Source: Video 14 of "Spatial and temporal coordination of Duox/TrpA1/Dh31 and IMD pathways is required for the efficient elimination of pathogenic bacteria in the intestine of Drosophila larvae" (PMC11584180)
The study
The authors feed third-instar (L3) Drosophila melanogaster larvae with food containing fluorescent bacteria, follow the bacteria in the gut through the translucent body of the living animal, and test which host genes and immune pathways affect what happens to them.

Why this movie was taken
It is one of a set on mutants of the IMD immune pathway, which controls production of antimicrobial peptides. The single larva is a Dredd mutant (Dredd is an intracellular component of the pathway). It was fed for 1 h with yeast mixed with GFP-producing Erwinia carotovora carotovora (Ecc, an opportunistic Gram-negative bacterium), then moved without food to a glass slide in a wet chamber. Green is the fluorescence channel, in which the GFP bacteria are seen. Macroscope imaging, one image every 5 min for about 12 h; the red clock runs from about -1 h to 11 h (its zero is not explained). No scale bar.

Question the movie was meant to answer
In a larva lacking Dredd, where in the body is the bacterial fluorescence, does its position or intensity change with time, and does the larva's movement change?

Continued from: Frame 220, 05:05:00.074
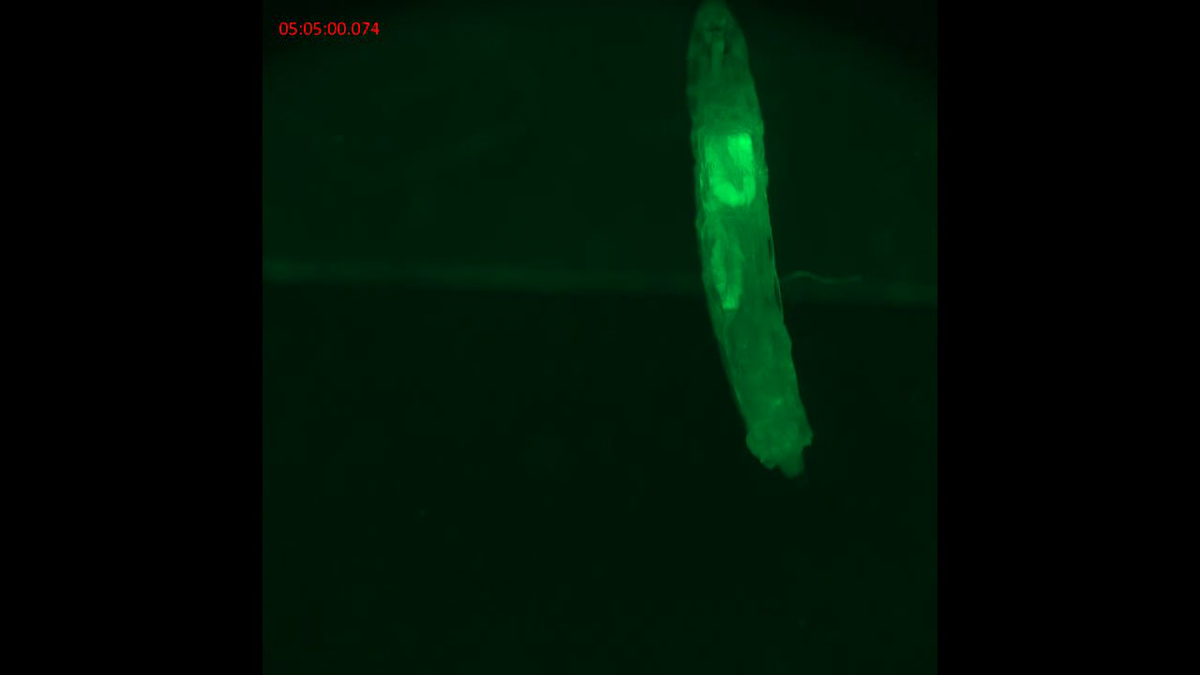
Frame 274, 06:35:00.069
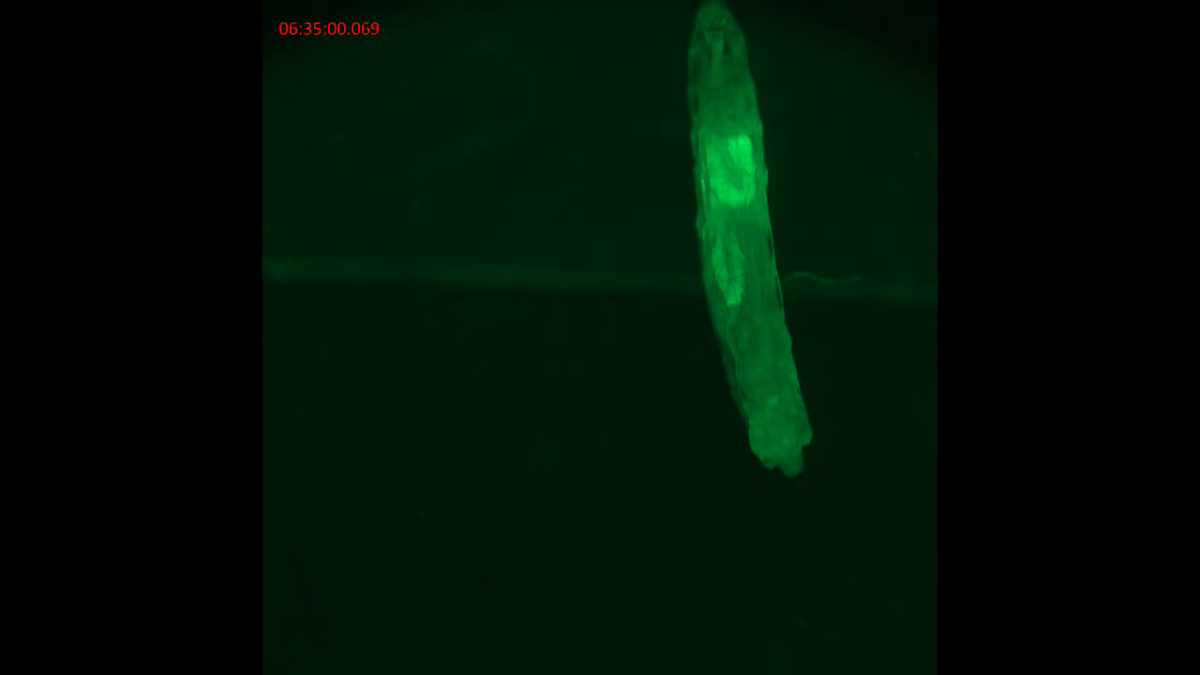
The larva is now motionless within the limit of detection. Over these 90 minutes its head, tail and midgut loop hold their positions, so the quiet has lasted about three hours. Sustained loss of body-wall contraction now seems more likely than brief movements missed between images, but paralysis, exhaustion and death cannot be told apart here.

Ecc fluorescence stays in the anterior midgut while the loop keeps dimming without being moved around: the pouch and bend lose about a further tenth. The gap between the limbs looks hazier only because the limbs fade; it dims slightly itself, so there is no sign of GFP collecting there. The rear trunk brightens a little more, and the signal summed over the whole animal hardly changes. That balance would fit bacteria lysing and GFP seeping from the lumen into the body, but a rise in autofluorescence could coincidentally offset the loss. Simple bleaching is less likely, because it would dim the trunk too.

Behind the loop, both hairpin strands are more evenly visible and finely cross-banded. Their tip draws slightly headward rather than advancing and their brightness holds or slips, so the bend's lost signal is not moving on down the gut as a bolus. Nothing suggests bacterial outgrowth.

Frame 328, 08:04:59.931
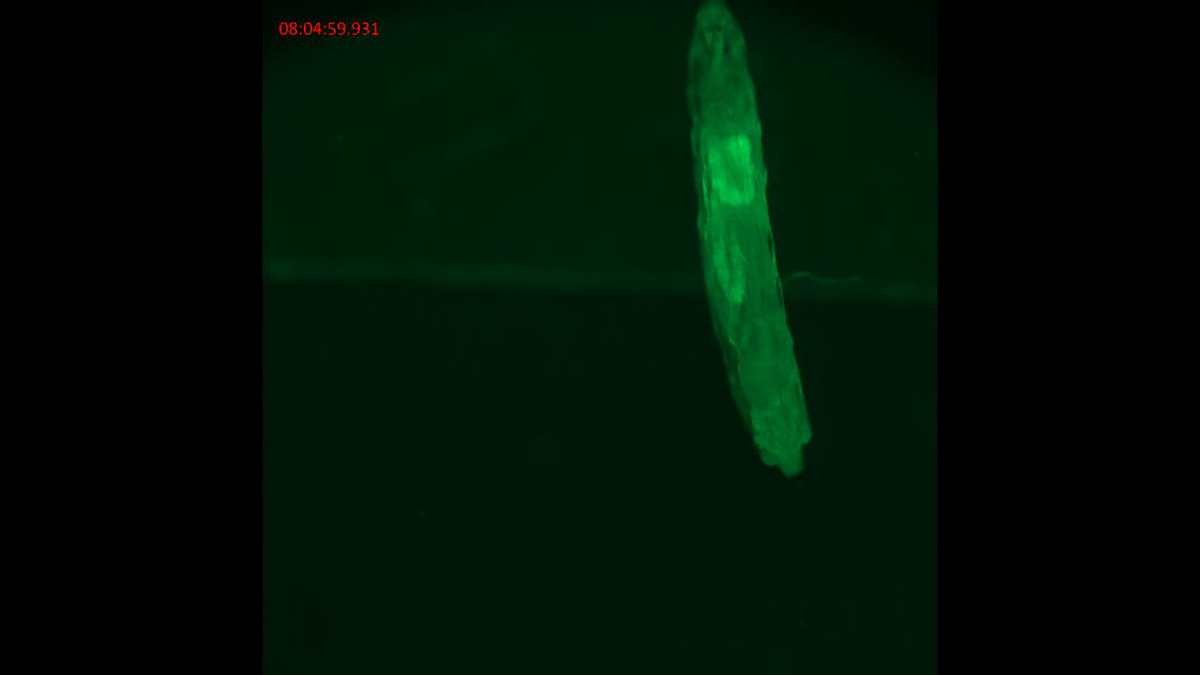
The larva stays motionless for a further 90 minutes: its head and midgut loop keep their positions, with no return of body-wall contraction. What changes now is slow and looks passive. The tail narrows by about 15%, chiefly between 7 h and 8 h, the rear flank becomes more wrinkled, and a thin line running tailward from the hairpin sharpens, perhaps a trachea or the edge of tissue drawing away from the cuticle. Loss of fluid or of muscle tone could do this, which fits a moribund or dead animal, but without a visible heartbeat or response to touch death remains a guess.

The anterior midgut still holds the Ecc signal, but the loop goes on fading at much the same steady rate, losing about another tenth. Until about 7 h the rear trunk had been brightening as the loop dimmed; now the trunk stops gaining, and the signal summed over the animal starts to fall. Leakage within the body alone can therefore no longer explain the loss. GFP breakdown, a change in its pH, bleaching or escape of fluid from the animal are possible. Persistent fluorescence does not prove live bacteria, because GFP is stable and can outlast them. The hairpin softens without advancing or brightening, so neither backward transit nor outgrowth is evident.

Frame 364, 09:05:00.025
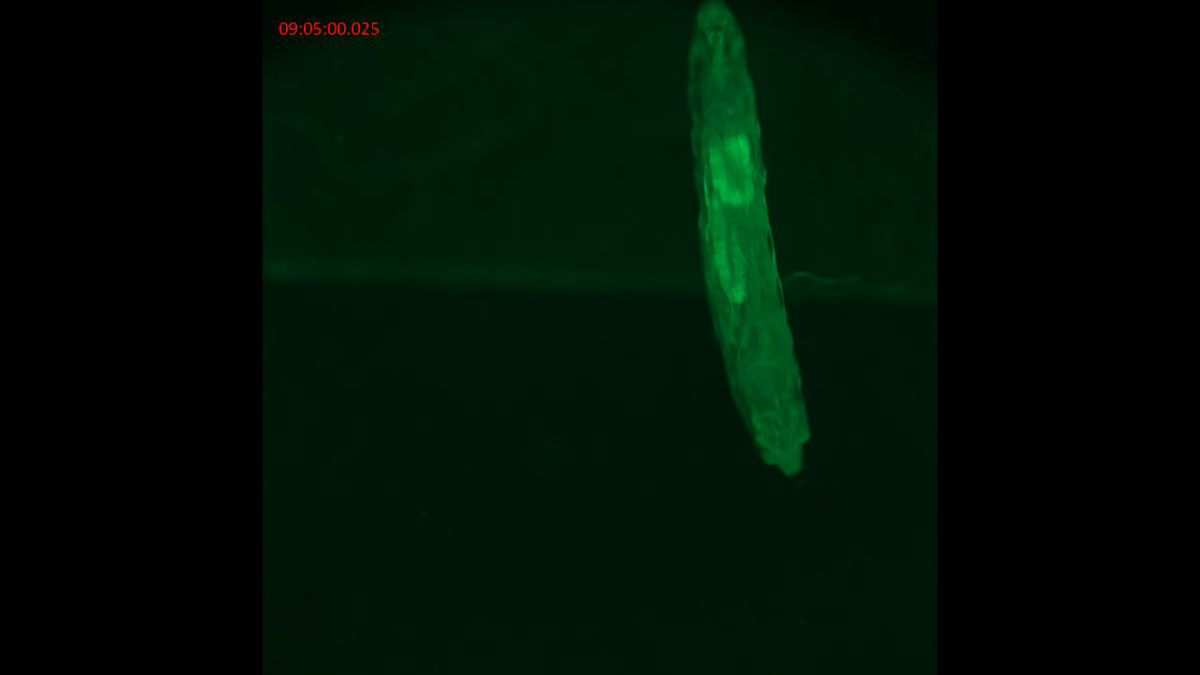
The larva stays motionless for another hour, with head, tail and gut loop in place, so the quiet has now lasted more than five hours and recovery looks unlikely. What changes most is brightness: the whole animal now fades faster than at any earlier time. The loop's pouch and bend lose about 12 to 15%, and the flank beside the hairpin loses about the same. The rear trunk also looks more streaked and creased. Tissue collapse and water loss in a dead or dying animal would explain this, with GFP breakdown or acidification as further possibilities. A failing lamp would not, because unrelated background fluorescence holds steady.

Ecc fluorescence remains in the anterior midgut and its outline has not spread. Because the loop fades along with the trunk, this is weak evidence for selective bacterial killing. The hairpin keeps its brightness, so it stands out only because the tissue around it darkens; its tip has not advanced. The thin line behind it fades, so it was probably a tissue edge or trachea rather than a path for bacteria. Neither transit nor outgrowth is visible.

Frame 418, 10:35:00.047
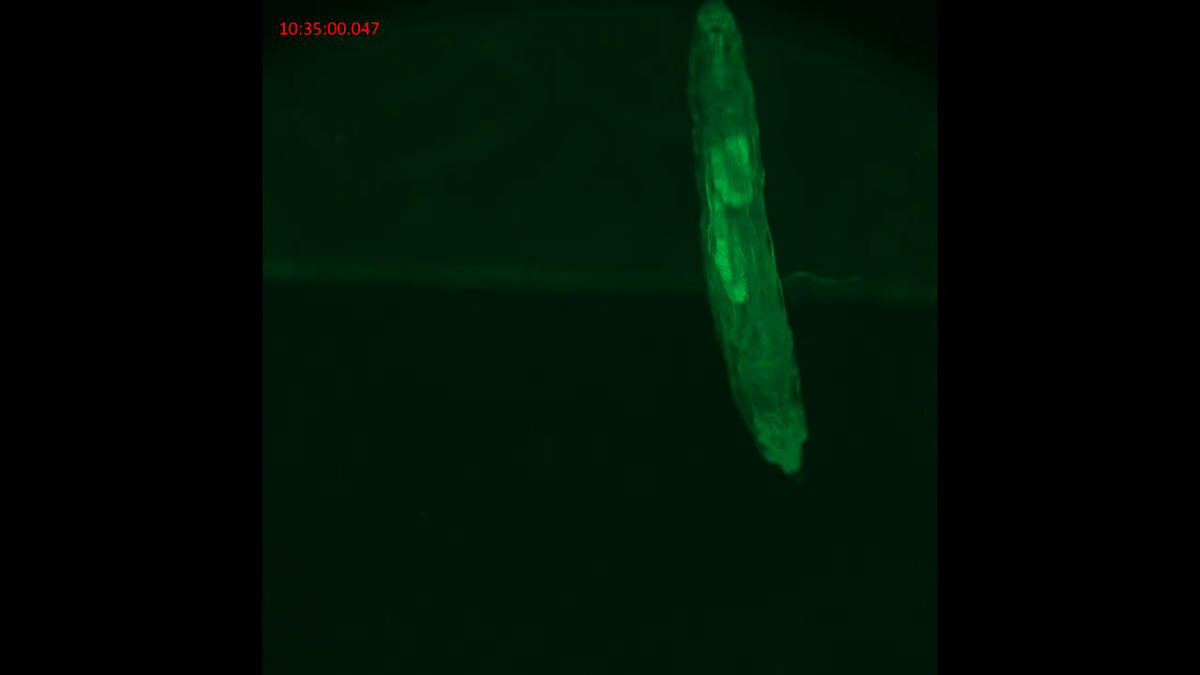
The larva remains motionless, now for about seven hours since it went quiet, and its tissues keep collapsing. The front trunk narrows slightly and dims, lengthwise folds or muscle edges sharpen, and the loop's bend becomes finely striated while the loop itself holds its place. Water loss and tissue breakdown in a dead or dying animal would explain these slow changes.

The main change is in the hairpin. Its outer strand brightens by nearly a fifth, most clearly from about 9 h 50, while the tissue beside it dims; by the end it is brighter than the faded Ecc loop, with an abrupt front edge. Its contrast can therefore no longer be put down only to darker surroundings. Released GFP or bacteria may be entering this strand or growing there, but its tip does not advance and no moving front links it to the loop. Autofluorescence of dying tissue, or a clearer view as overlying tissue shrinks, is equally possible.

The loop continues to lose signal, another 13% or so at its bend, and is now little more than half as bright as it was in the first hours. It is fading in place rather than emptying, so active clearance is still not evident, and outgrowth can no longer be dismissed for the hairpin.

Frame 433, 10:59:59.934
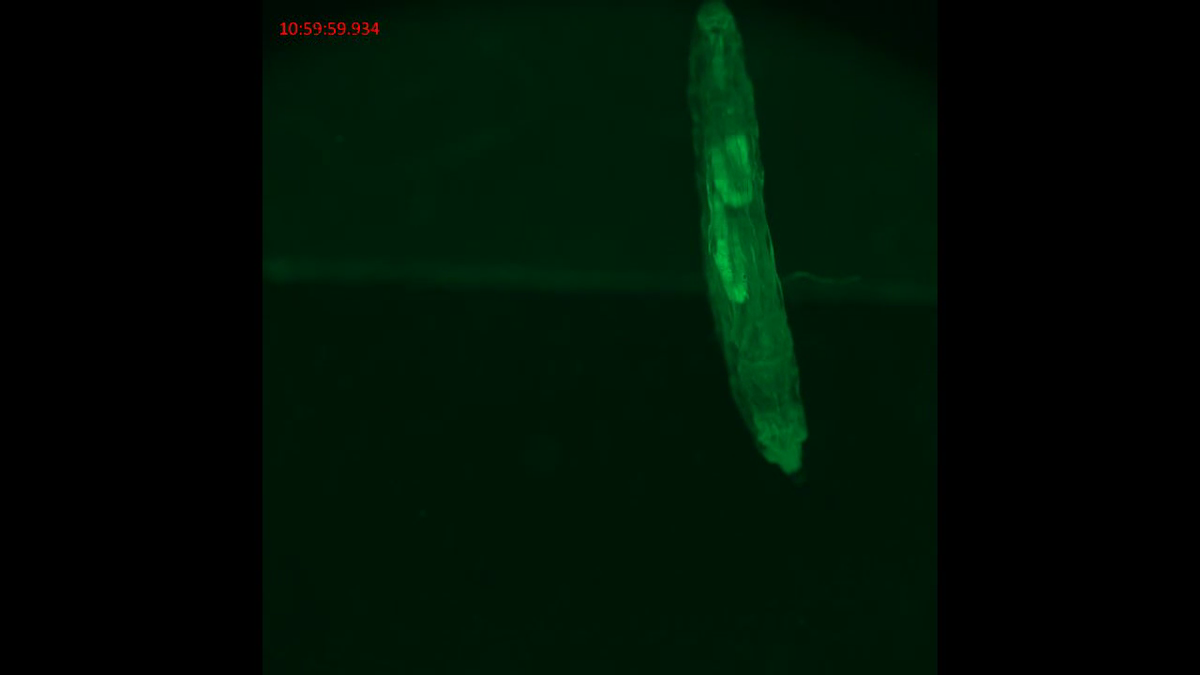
The larva stays motionless over these last 25 minutes, and its gut and body wall barely change. The Ecc-filled loop and the hairpin keep their positions, and the fine striations over the loop's bend soften slightly, perhaps as overlying tissue settles. The hairpin's outer strand stays bright but no longer brightens or lengthens. That plateau gives no further support for bacterial outgrowth there, though 25 minutes is too short to exclude slow growth or to tell bacteria from released GFP or autofluorescence.

Across the recording, this Dredd mutant held its bacterial fluorescence in the anterior midgut while the loop faded to little more than half its early brightness. It moved in place until about 3 h 40, then became still and did not recover. Retention therefore apparently does not require Dredd. In the study's control larva fed Ecc, the anterior load instead disappears within about half an hour, some two hours into its recording, leaving only a faint glow in coils farther back, and the animal keeps moving for hours afterwards. Slow fading and early stillness in the mutant would fit a failure to kill trapped Ecc without IMD-driven antimicrobial peptides. With one larva of each kind and no counts of live bacteria, that remains a likely reading rather than proof.

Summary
The larval gut is a muscular tube that normally carries food backward, while enzymes, acid, reactive oxygen species and IMD-driven antimicrobial peptides act on swallowed microbes. In this larva, Dredd loss should largely disable the peptide arm. From about -1 h, Ecc fills a U-shaped loop, probably the anterior midgut at or near its valve-like junction with the acid-secreting region (PMC2933646). Until about 3 h 40 the larva moves in place: its front segments shorten and re-extend, the tail stays anchored, and the loop slides to and fro while its contents shift between a front pouch and the bend. No bright load passes backward.

Movement stops at about 3 h 40 and does not return. The loop dims slowly from about 4 h 15, to little more than half its early brightness by 11 h. The trunk behind it does the opposite at first: it brightens, fastest between 2 h and 3 h 30, levels off near 7 h and then fades with the rest of the animal. From about 7 h the body narrows and creases, suggesting a dying or dead animal. A hairpin tube behind the loop brightens in two phases, up to about 5 h and again from 9 h 30 to 10 h 40.

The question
Mostly answered. Position: bacterial fluorescence stays in the anterior loop from -1 h to 11 h, with only small shifts that follow body movement. Intensity: the loop keeps most of its brightness for several hours, then fades to about 55%; its brightest parts saturate the image until about 5 h, so early loss may be underestimated. Until about 7 h the signal summed over the animal is nearly constant, because the trunk gains while the loop loses; afterwards it falls by about 30%. Lysis and leakage, bleaching, GFP breakdown or overlying tissue could contribute, so bacterial survival is unresolved. Movement: it ends at about 3 h 40.

The study's other larvae put this in context. A control fed Ecc also holds its load anteriorly but loses it abruptly between about 2 h and 2 h 30 of its recording, and keeps moving for hours. Larvae lacking Relish or PGRP-LE keep anterior fluorescence and become still, as here. Retention thus seems independent of Dredd, whereas prompt loss of the fluorescence seems to need the IMD pathway. Single larvae without live counts cannot prove this, or that infection caused the stillness.

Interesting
1. The trunk brightens by about half or more between 0 and 7 h, and this starts before the larva stops moving. The gut wall may leak GFP or bacteria before systemic collapse rather than because of it. Confidence is high for the rise and its timing, and low for leakage, since stressed tissue can autofluoresce; a Relish mutant shows a similar rise, whereas the Ecc-fed control shows no lasting one. Timed haemolymph plating and a fed gut-barrier dye would test it, with larvae fed unlabelled Ecc as controls.

2. The hairpin gains most of its brightness while the larva is still moving, then brightens again late, when everything around it fades, and finally outshines the loop. Released GFP or a few bacteria may pass the valve early and grow or accumulate later. Its tailward turn argues against an anterior Malpighian tubule, whose bend leads toward the head in embryos (PMC3898071). Confidence is high for both phases and low for the cause. Dissection, anti-Ecc staining and regional plating would test it.

3. A pouch at the front of one limb empties and refills while the loop keeps its contents. Visceral muscle may churn food ahead of a closed valve at the midgut junction. Confidence is moderate for recurrence and low for the mechanism, since tilting could mimic it. Fast imaging of a visceral-muscle calcium reporter, with muscle silencing, would test this.

